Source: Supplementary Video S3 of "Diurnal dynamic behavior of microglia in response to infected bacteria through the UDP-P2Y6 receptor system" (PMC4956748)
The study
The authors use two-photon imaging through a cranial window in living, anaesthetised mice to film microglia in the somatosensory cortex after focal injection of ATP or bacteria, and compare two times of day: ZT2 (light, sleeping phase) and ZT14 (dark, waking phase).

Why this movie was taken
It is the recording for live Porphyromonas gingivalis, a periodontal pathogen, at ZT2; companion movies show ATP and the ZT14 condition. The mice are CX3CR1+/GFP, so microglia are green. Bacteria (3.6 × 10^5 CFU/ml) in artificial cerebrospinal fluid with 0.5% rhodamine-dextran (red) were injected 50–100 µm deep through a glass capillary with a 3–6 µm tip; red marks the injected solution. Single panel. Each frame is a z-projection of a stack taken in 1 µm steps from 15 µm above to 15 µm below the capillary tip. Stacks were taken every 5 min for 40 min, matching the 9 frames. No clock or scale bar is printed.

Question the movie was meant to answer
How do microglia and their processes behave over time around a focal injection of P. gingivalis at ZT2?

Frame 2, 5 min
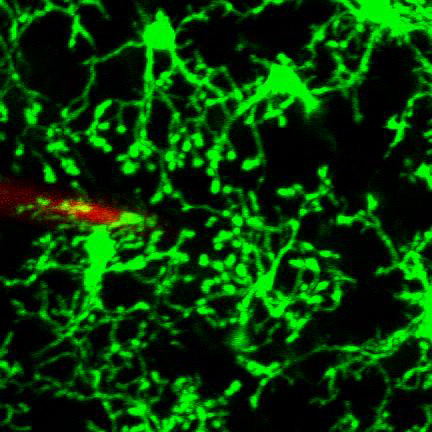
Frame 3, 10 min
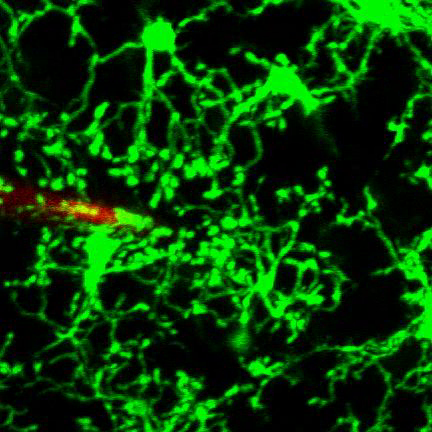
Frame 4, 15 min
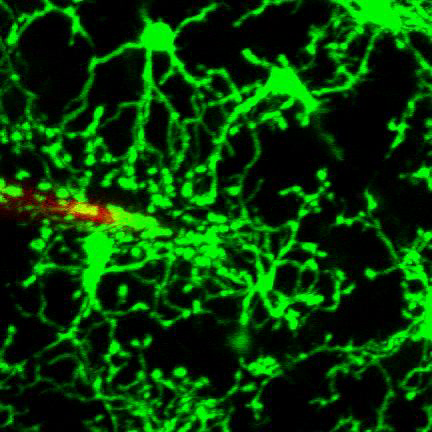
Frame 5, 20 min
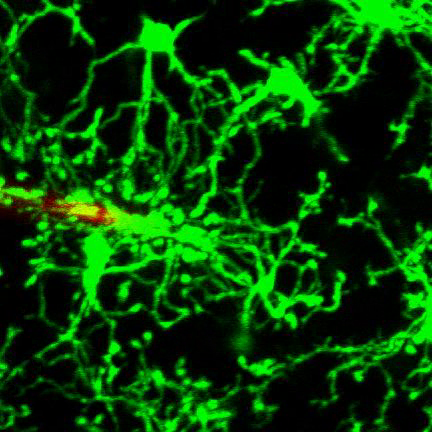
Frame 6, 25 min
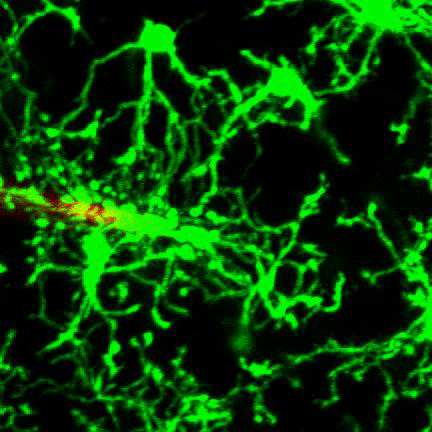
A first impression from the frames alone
The barrier is a spindle in line with the capillary, not a ball around its mouth. Seen: the cap grows straight ahead along the capillary axis. It joins the mass from the cell ahead to form a narrow spindle that reaches well past the visible dextran. At 0 min a faint dextran plume also extends ahead of the tip. Established: a point source diffusing in uniform tissue would give a roughly round target. Inference: the attractive target is line-shaped. It could be a fluid jet, a needle track cut when the tip was advanced and pulled back, a glass tip extending past the visible dextran, or simply the line between two opposing groups of cells. Each option changes where the cue is thought to be.

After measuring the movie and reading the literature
Microglial spindle may coat a hidden pipette tip
In this one recording, the green spindle of microglial processes lies along the injection pipette and stops where the unseen tip may sit, so it may be a coat on the glass rather than evidence that the chemical signal is line-shaped.

The cause of this shape could not be tested: the glass tip, the bacteria and tissue damage are not imaged, and the spindle ahead of the dextran is present in 1 of 4 movies, with no second movie of live P. gingivalis at ZT2.

Microglia send processes to injury, to nucleotides and to inserted solids. The first reader saw a barrier in line with the capillary and asked whether the attractive target is line-shaped.

The spindle is real, but later than stated. From the bright-dextran end, the densest forward direction is the capillary direction from 20 min, and the bright core in frames 7-9 lies within 1.5° of it. It reaches about 20 µm past the bright dextran. A cap on the dextran end and a mass near the cell ahead fuse at 20-25 min. The distal half is 25° off axis at 10 and 20 min and becomes axial only by 30 min, with a small margin.

The faint red ahead is not a 0 min plume: its profile is the same at 40 min within about two grey levels. Freely injected dextran should spread and fade, so this red is probably trapped (inference). The far edge of the spindle stays at x about 218 from 15 min, where visible dextran ends in the other three movies (213-219). I infer that the true tip may lie beyond the bright dextran and that processes sheath and cap it, at about 50%.

Controls help and limit this. With ACSF a green rod forms on the shaft while the plotted response stays near zero, so a coat needs no bacteria. fMLP shows a thin version and LPS only patches. In PSB and control-siRNA stills, P. gingivalis gives coats on the shaft that stop about at the visible tip, so they support coating, not extension ahead.

Elsewhere the shape varies: a ball with ATP at ZT14, a blob with ATP at ZT2, patches with P. gingivalis at ZT14, compact clusters with S. mitis and UDP. Heat-killed P. gingivalis has a mass ahead in line, which fits a hidden tip or a track.

An orientation test for a line target was inconclusive. Opposing cells, or a needle track, remain possible; a jet is less likely.

The paper displays the spindle (Fig 2i) without describing it. Process extension toward implants within minutes is already known. What is left is a caution: the end of bright dextran may not mark the source.

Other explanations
1. Line between two opposing groups of cells, about 23% as the main cause. For: two pieces fuse, the far one next to the cell ahead; distal half off axis at first. Against: that cell's soma is about 38 px off axis, yet the final core is coaxial. It probably contributes to the distal half in any case.
2. Needle track from overshoot and withdrawal, about 15%. For: coaxial, fixed end; heat-killed P.g also has a mass ahead in line (Fig 3i). Against: no clear extension ahead with ACSF. No damage stain; not excluded.
3. Fluid or bacteria jet, about 8%. Against: red ahead is static and no dextran cloud is visible in tissue in 4 of 4 movies. Unlabelled bacteria in a line could not be seen.
4. Projection, bleed-through or drift, about 4%. Projection hides whether processes lie on, around or inside the glass, but does not create a growing coaxial core; the red profile does not change as green grows.

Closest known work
Nearest opened: PMC11217463 (passages). It says earlier studies found microglia direct processes toward a microelectrode minutes after implantation, and measures microglial coverage of the probe. Same: processes going to and coating an inserted solid. Differs: large electrodes, coverage measured over days, no pipette or bacteria. Left as new: only the axial shape past the visible dextran in one recording.
PMC4956748 (source, opened): same recording; shape shown, not described.
PMC6513965 (abstract opening only) and PMC7769883 (abstract opening only): microglial motility to photodamage and ATP; no axial barrier in what was read.
The source's ref 25, whose method it follows, was not found or opened.

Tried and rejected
- Point versus line target from process orientation: the test the line-source claim needs. It did not support a line: frames 4, 6, 7 and 9, best segment 0.14-0.30, best free point 0.18-0.31, the latter settling on a soma at about (92,270). Inconclusive; output was cut off.
- Principal axis of all dense green: 14-30°, merged with somata and side processes; this disagrees with the 1.5° core result, which is limited to the bright core.
- Dextran width ahead of the bright end: 8 px on one measure, 15-25 px on another; no taper claimed.
- Process crossings relative to the tip: not interpretable.
- A hidden tip predicted from capillary tilt: geometry unknown, dropped.

